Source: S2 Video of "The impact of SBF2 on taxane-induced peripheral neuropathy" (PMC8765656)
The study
The authors differentiate human induced pluripotent stem cells, reprogrammed from blood cells of female donors, into sensory neurons in culture. They test how the cancer drug paclitaxel, with or without knockdown of the gene SBF2, affects these neurons' viability, morphology, sodium currents and gene expression.

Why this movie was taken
It belongs to the first part of the work, on the effect of paclitaxel alone over a range of doses. It is a time-lapse of the sensory neuron culture treated with 300 nM paclitaxel; a companion movie (S1 Video) shows vehicle treatment. There is one panel, in greyscale transmitted light (it looks like phase contrast), with no fluorescent marker evident. Drug treatments in the study lasted 48 h, but the length of this movie, the frame interval and when the drug was added relative to the first frame are not stated. The donor line is not stated either. No clock is printed. Scale bar 1000 µm.

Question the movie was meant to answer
How do the neurons, their neurites and the network they form behave over time in the presence of 300 nM paclitaxel?

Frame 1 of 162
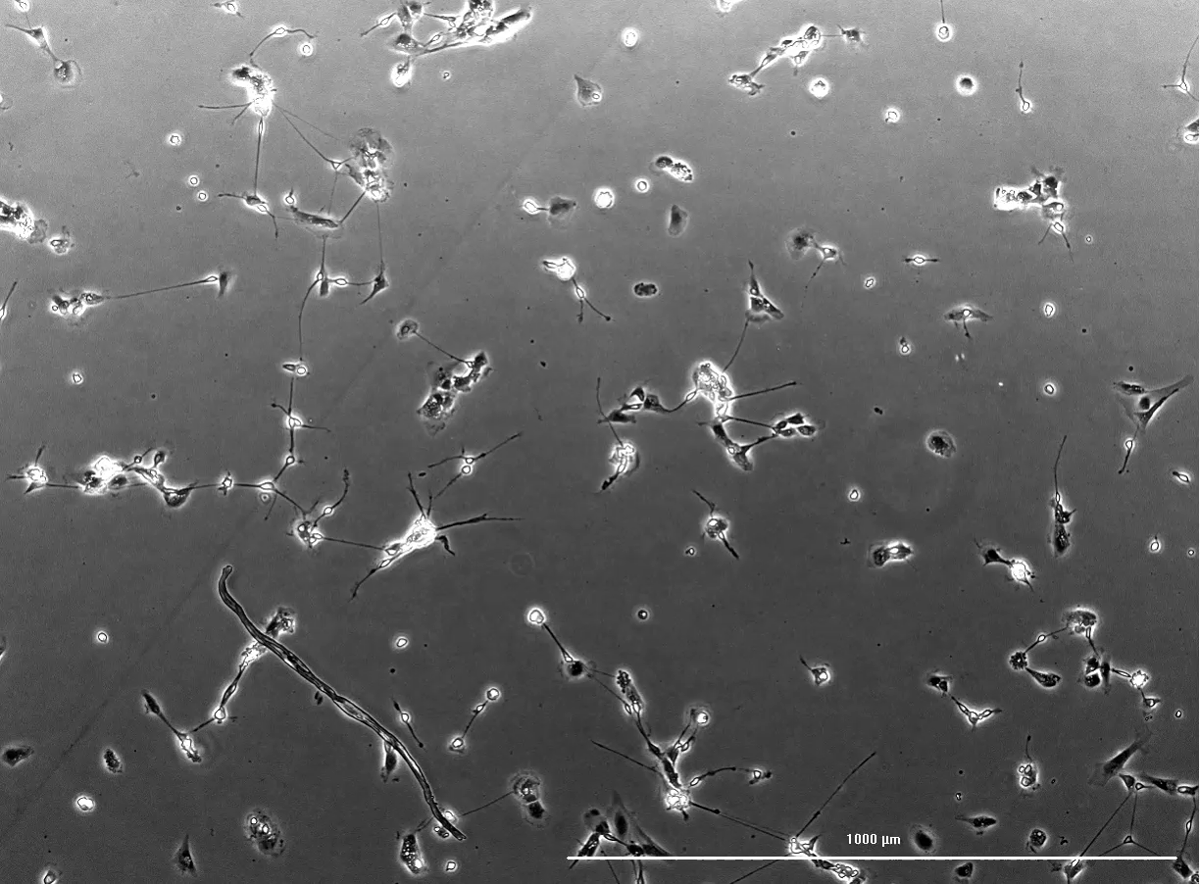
Sensory neurons derived from human iPSCs are building a sparse network here. Each neuron has a compact, phase-bright soma and sends out neurites, whose microtubules provide both mechanical support and tracks for motors that carry organelles and membrane to the tips. Growth cones steer by combining actin-driven protrusion with microtubules that repeatedly grow and shrink. Paclitaxel binds β-tubulin and suppresses that turnover. Neurons do not divide, so the drug threatens them mainly through neurite growth, transport and axon maintenance rather than blocked mitosis. The movie asks whether neurites extend, hold or degenerate at 300 nM.

At this point the network is partial. Somata have gathered into small ganglion-like clumps, and straight, apparently taut neurites, many about 100–200 µm long, radiate from them or link neighbours into chains. Many other neurons are bipolar with short processes, and much of the substrate is still uncrossed. Flatter, darker cells are probably non-neuronal or incompletely differentiated; if they still divide, paclitaxel could arrest them in mitosis. Scattered round, bright cells without neurites may be poorly attached or dying. The thick ribbon is probably a stray fibre, not a nerve bundle. Because the time of drug addition is unknown, these features cannot yet be attributed to paclitaxel.

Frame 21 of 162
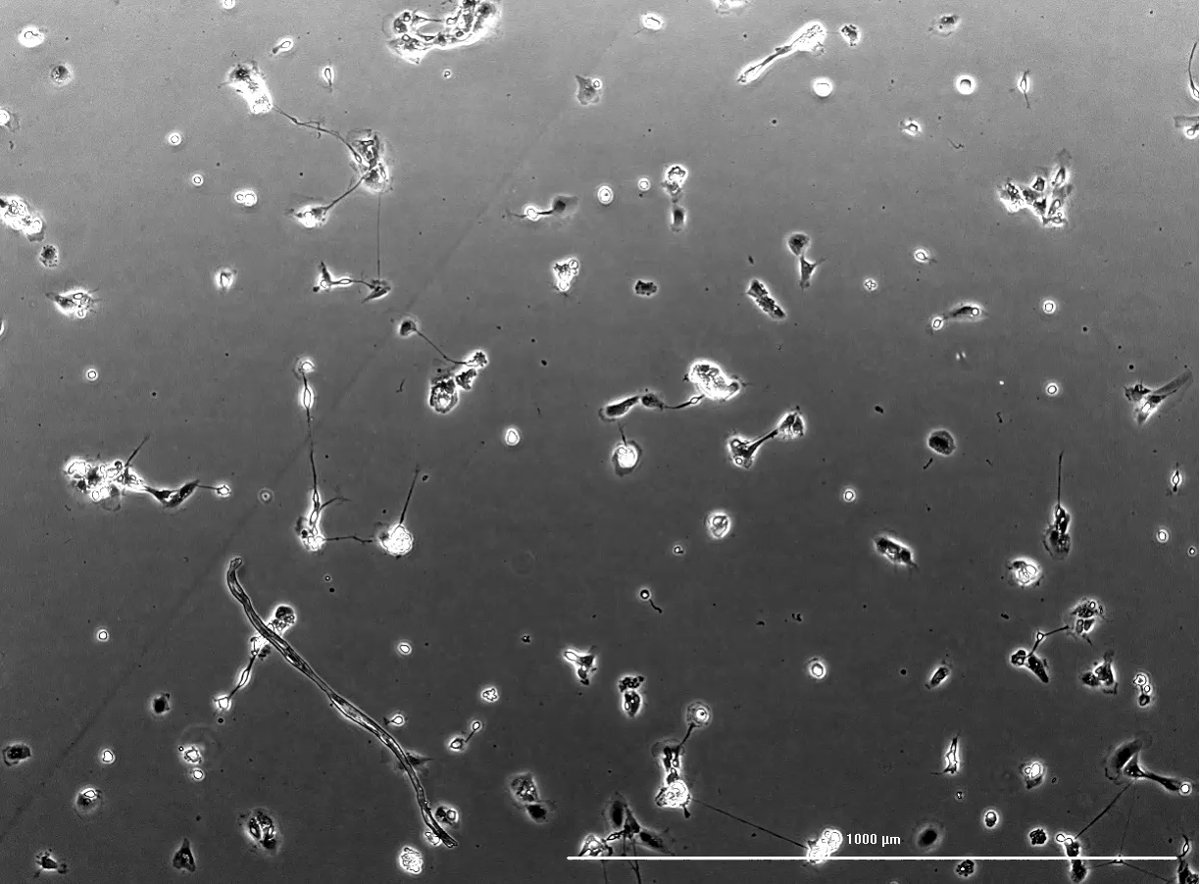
The network is coming apart by losing neurites, while most somata persist. Loss is fastest early: several long neurites and bridges between clumps disappear first, and the large star-shaped clump soon loses most of its radiating processes. Further links then fail more slowly, leaving roughly a third of the long neurite stretches, and little new outgrowth offsets this.

Released neurons draw toward remaining partners. The chain of bipolar neurons straightens after losing its side connections, and its lower somata join the clump below, while other clumps round up. Beside the star-shaped clump, a bipolar neuron, probably with a second soma pressed against it, shifts about 45 µm along its remaining process, reels its neurites in and becomes one smooth bright ball. This supports the earlier impression of taut neurites: actomyosin tension probably wins once tip adhesion or microtubule support weakens. One surviving bridge between upper clumps has gone slack and crooked. Retraction appears to dominate over beading; the short curved threads drift between images and are about as common in the vehicle culture, so they are poor evidence of severed neurites.

The vehicle culture starts with a similar number of long neurites and keeps them over the same interval. That makes routine handling a less likely cause and paclitaxel a likelier one, perhaps through suppressed microtubule turnover, although one field each cannot exclude local differences in adhesion. Soma persistence does not prove viability.

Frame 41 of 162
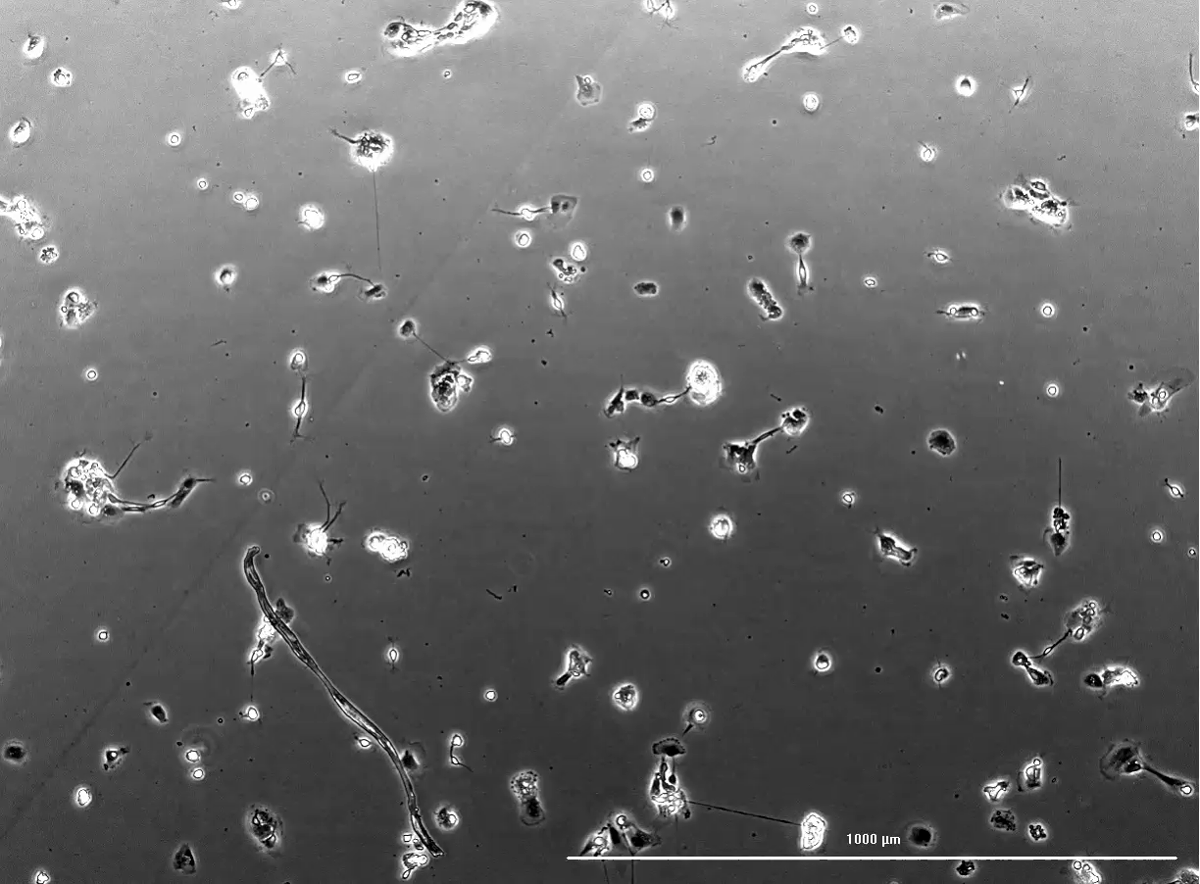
Neurons keep losing long-range connections, and as tension is released the clumps pull into compact balls. Most breaks come early. The bipolar chain parts, leaving two linked neurons above and a clump below; that clump's bridge to its neighbour retracts, and the upper clump loses its slack bridge and then its side neuron. The clumps then round up, as expected if cell–cell adhesion and actomyosin contraction outcompete a weakened grip on the substrate.

Loss is selective: the fine neurite descending from the upper clump stays taut even as the clump rounds, so its attachments still bear load. Nor is motility abolished. One neuron separates from a small central clump, trails a process, and ends as a bipolar cell, while the clump below the broken chain holds several short processes. Actin-driven movement and short-range outgrowth therefore persist. Over the same interval the vehicle culture keeps its long links and its clumps stay spread and spiky, so this collapse is not simply what the culture does under observation. Paclitaxel's suppression of microtubule turnover could favour the loss of long neurites without immediate soma death; weaker adhesion, whether caused by the drug or peculiar to this well, could contribute.

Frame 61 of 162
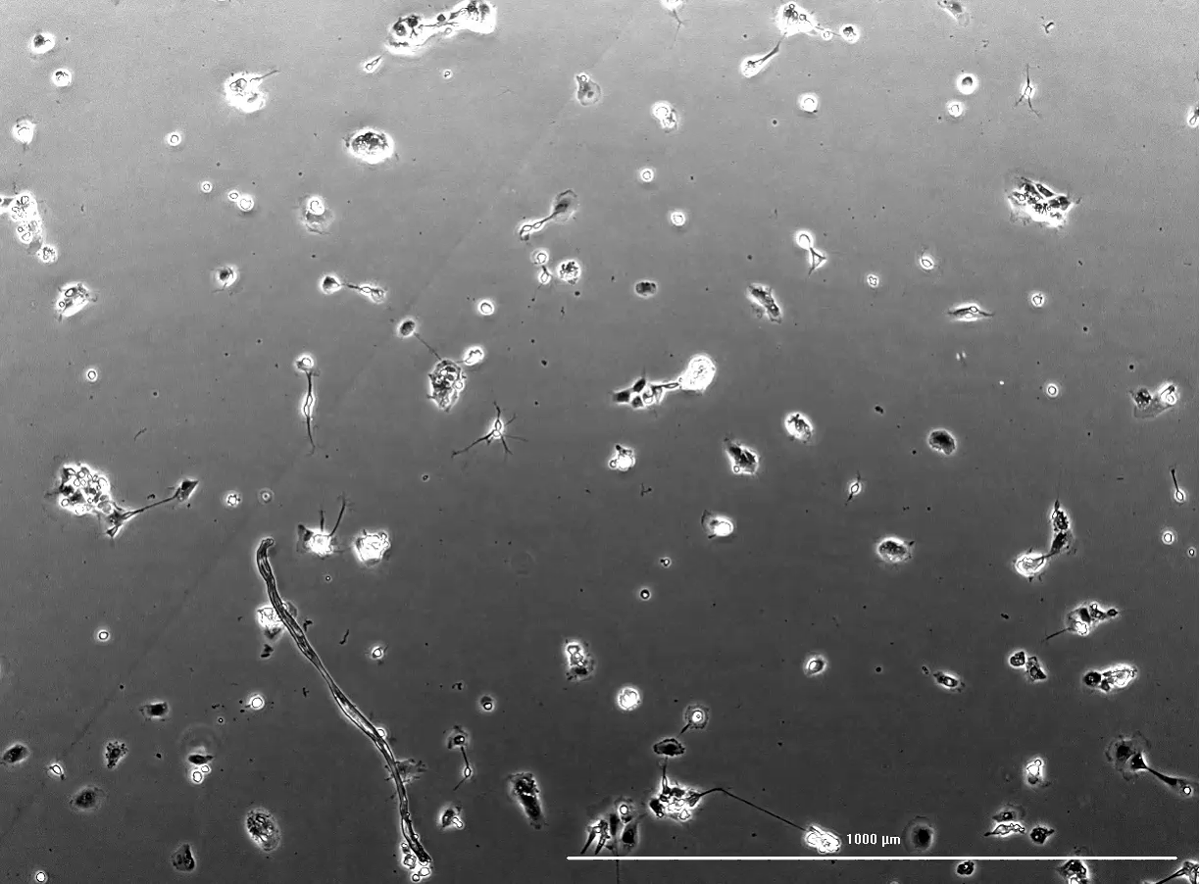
The culture is shifting from simple collapse toward remodelling: long connections still fail, but some cells spread and regrow processes. The upper clump's fine descending neurite, the taut one noted earlier, slackens with its far end free; soon only a straight stub remains on the clump, and by midway that is gone too. No string of beads marks its path, so it has let go at its far end and been drawn back rather than fragmenting. The thick bridge between two central clumps also gives way and both draw in, while the long bridge near the bottom persists with a kink.

Against this, the bright ball left when the bipolar neuron beside the star-shaped clump reeled in its neurites comes back to life. It sends out several thin processes and extends one to roughly 80 µm, and two soma outlines become visible inside it, so it is probably two neurons pressed together. Complete retraction was therefore reversible: these cells survived it and can start neurites again. Several upper clumps flatten and grow spiky edges, so the earlier picture of clumps steadily rounding up is too simple, and a general adhesion failure is less convincing.

Actin-driven protrusion evidently remains active. Paclitaxel-stabilised microtubules might still support short processes while long links are poorly maintained, a contrast with the vehicle culture, where long links persist through this interval.

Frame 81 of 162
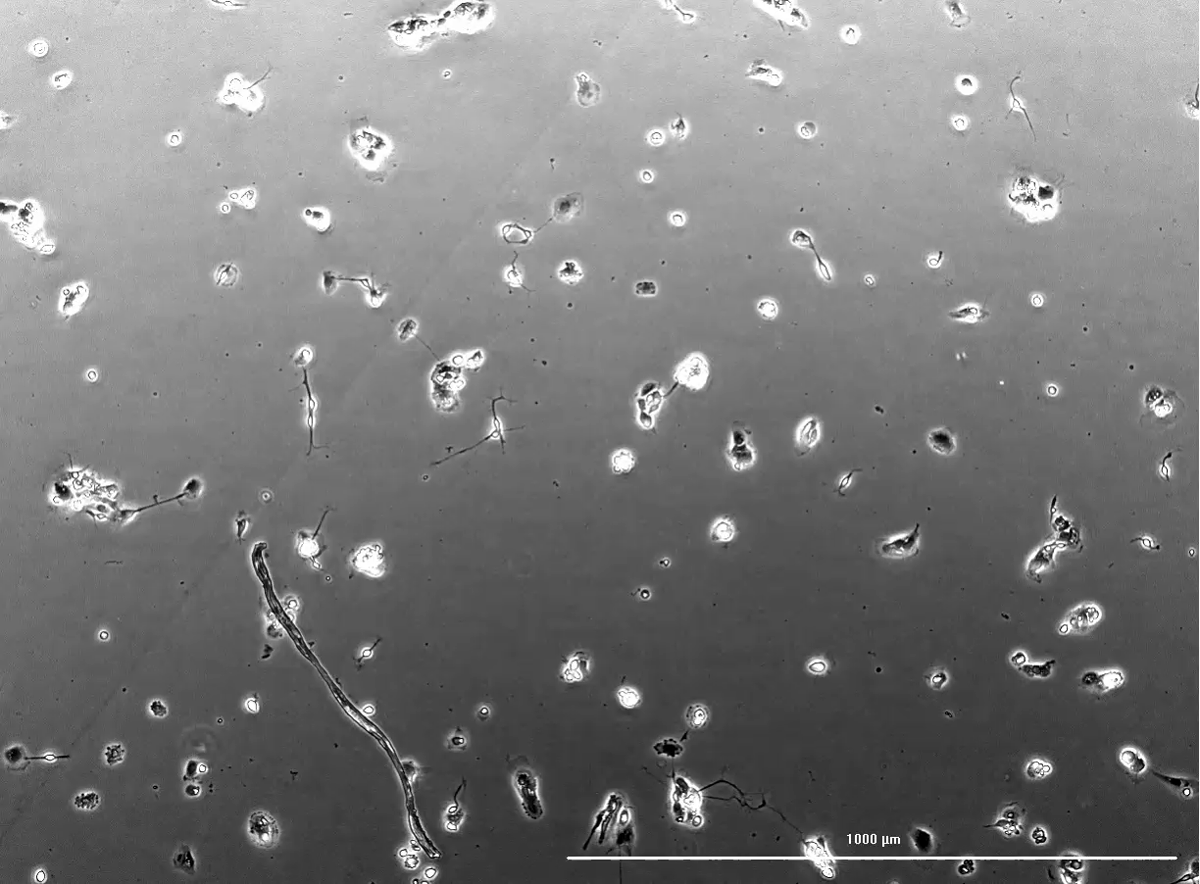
Individual neurons are still growing while their connections fail, so 300 nM paclitaxel, if already present, does not block neurite extension. The multipolar pair from the last note lengthens its leading process from about 80 to about 120 µm early on, then stalls, and some of its short processes withdraw. Two soma outlines, one elongated and one round, now stay visible side by side; with thin, branching processes and one dominant neurite, they are very probably two adjoining neurons. Near the upper edge a small neuron elongates into a bipolar form, and a round cell beside the stray fibre sprouts two short processes.

Links between cells fare worse. The long lower bridge goes slack early, and its strands part near the left clump: one comes free at its far end and is left hanging from that clump, while the other becomes sharply kinked with short side twigs and thins toward its far end, but stays traceable. The bridge was thus a bundle, and part of it has let go while the rest has lost tension. A short two-cell link breaks early, and late on a spread cell at the lower right rounds up and pulls away from its thick process.

Growth cones thus probably keep enough dynamic microtubules and actin to advance; holding long, loaded links may be the weaker step.

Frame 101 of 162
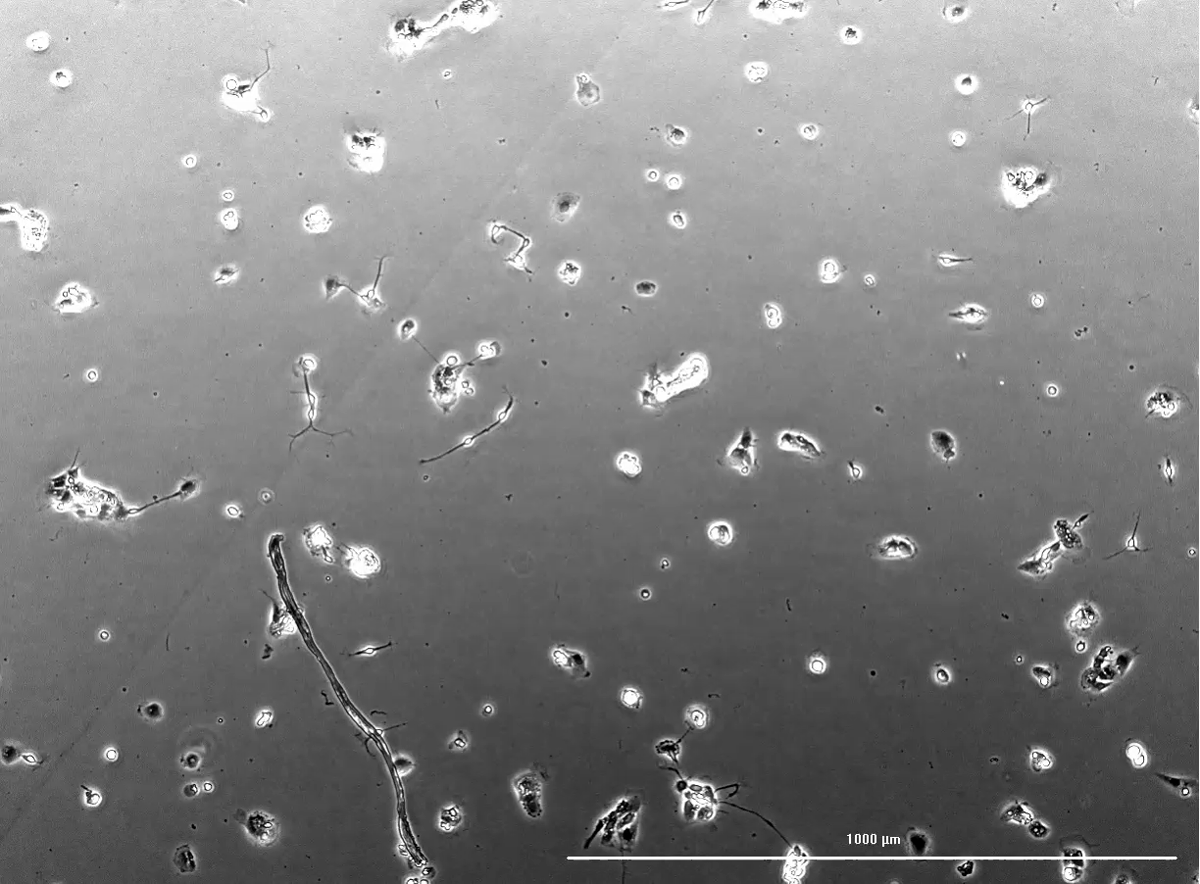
Growth now visibly coexists with loss. Left of the central clump, a long bipolar unit that probably holds two somata in tandem deepens the short fork already present at its lower tip, until the arms reach roughly 50–70 µm. Other small neurons become three-pronged or lengthen thin processes. Either the two branches of one growth cone both gained microtubule support and kept advancing, or neurites of the two neurons, bundled until now, are parting. In both cases paclitaxel, if present, has not frozen their cytoskeleton.

The multipolar pair loses its side processes, and its two somata slide from about 20 to about 70 µm apart along one shared process. Because both outlines were already there beforehand, and no cell rounds up and splits, two neurons separating is a better explanation than a division under a mitotic inhibitor. Motors and adhesion between the cells therefore still allow soma movement.

Elsewhere a clump beside the stray fibre withdraws its neurite, and neighbouring clumps merge at the centre and lower right. By midway the slack strand of the lower bridge has pulled nearly straight while the gap between its end clumps shrinks, from about 180 to about 120 µm by the end. The kinks can be followed as they smooth out, so the same neurite has probably regained contractile tension; the detached strand remains a free, crooked process.

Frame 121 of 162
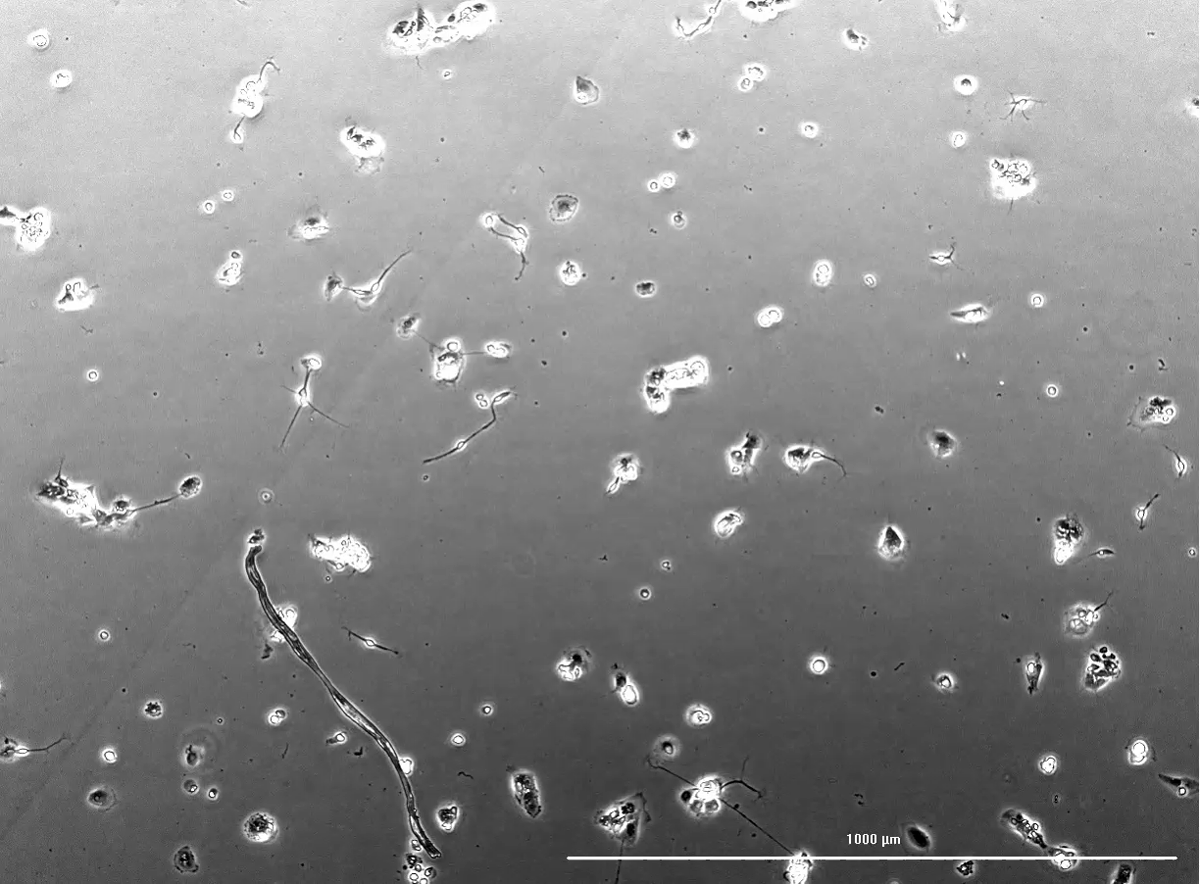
The surviving neurons keep re-forming their processes under tension, with outgrowth and withdrawal still side by side and no wholesale degeneration. In the forked pair, the two tandem somata pack into one compact body and the branch point moves up to it, until two straight arms of roughly 85 µm leave it directly, with short new side processes. The shared stem has probably shortened or unzipped because the arm tips hold while tension pulls on the junction. The elongated clump right of centre grows a process of about 70 µm, and the small bipolar cell near the fibre lengthens. Processes beside the fibre reach out midway, then withdraw.

The two clumps at the fibre's upper end touch and fuse into one, so cohesion still favours aggregation. The lower clump's bridge pulls straight, supporting renewed tension, while the two-cell chain above it breaks. The separated pair stays joined, but its shared process kinks abruptly at the end as a small doublet touches its upper body, perhaps through a sideways pull. Paclitaxel, if present, has not frozen these neurites, but durable connections remain rare, whereas the vehicle culture still carries many long links at this stage.

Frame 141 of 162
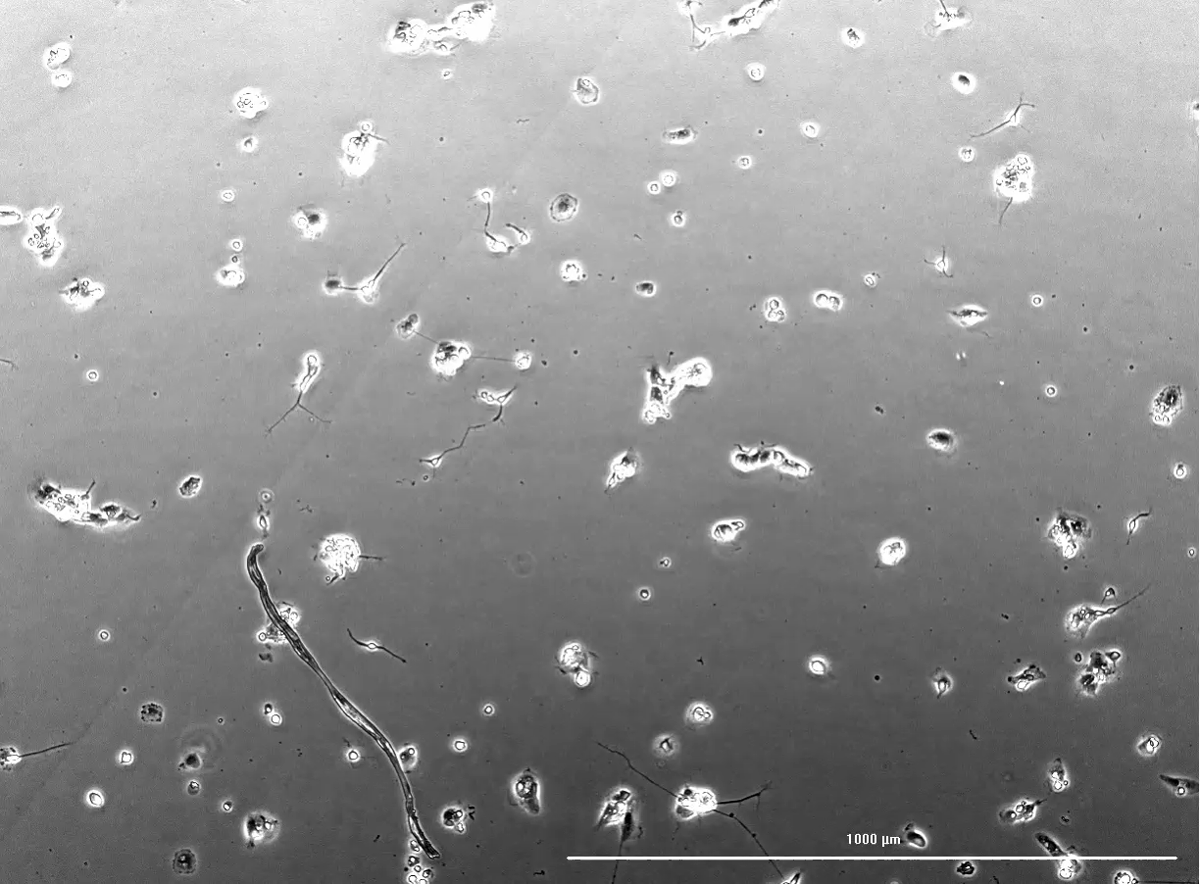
New contacts are now pulling cells together instead of maturing into a network. Near the lower centre, two small cell groups become joined by a short process. The link then shortens until they meet and form one compact group, probably through actomyosin contraction with weak substrate grip, though active migration could contribute. The two clumps right of centre also fuse early; the roughly 70 µm process described earlier is withdrawn afterwards. The forked pair does the same with the round cell above it: its somata pull up about 25 µm against that cell while the branch point hardly moves, so a stem is drawn out again between body and fork, and the arms shorten.

Long outgrowth still persists: the lower star-shaped clump extends its upper-left neurite from about 85 to 160 µm, mostly early, a small neuron near the upper right becomes a long bipolar cell, and a clump at the lower right sends out a process of about 110 µm past a small neighbouring cell. In the separated pair, the lower soma advances into its leading process, leaving a crooked trailing connection, consistent with somal translocation.

If paclitaxel is present, it has not stopped elongation or soma movement; stable spacing between anchored neurons looks harder to maintain.

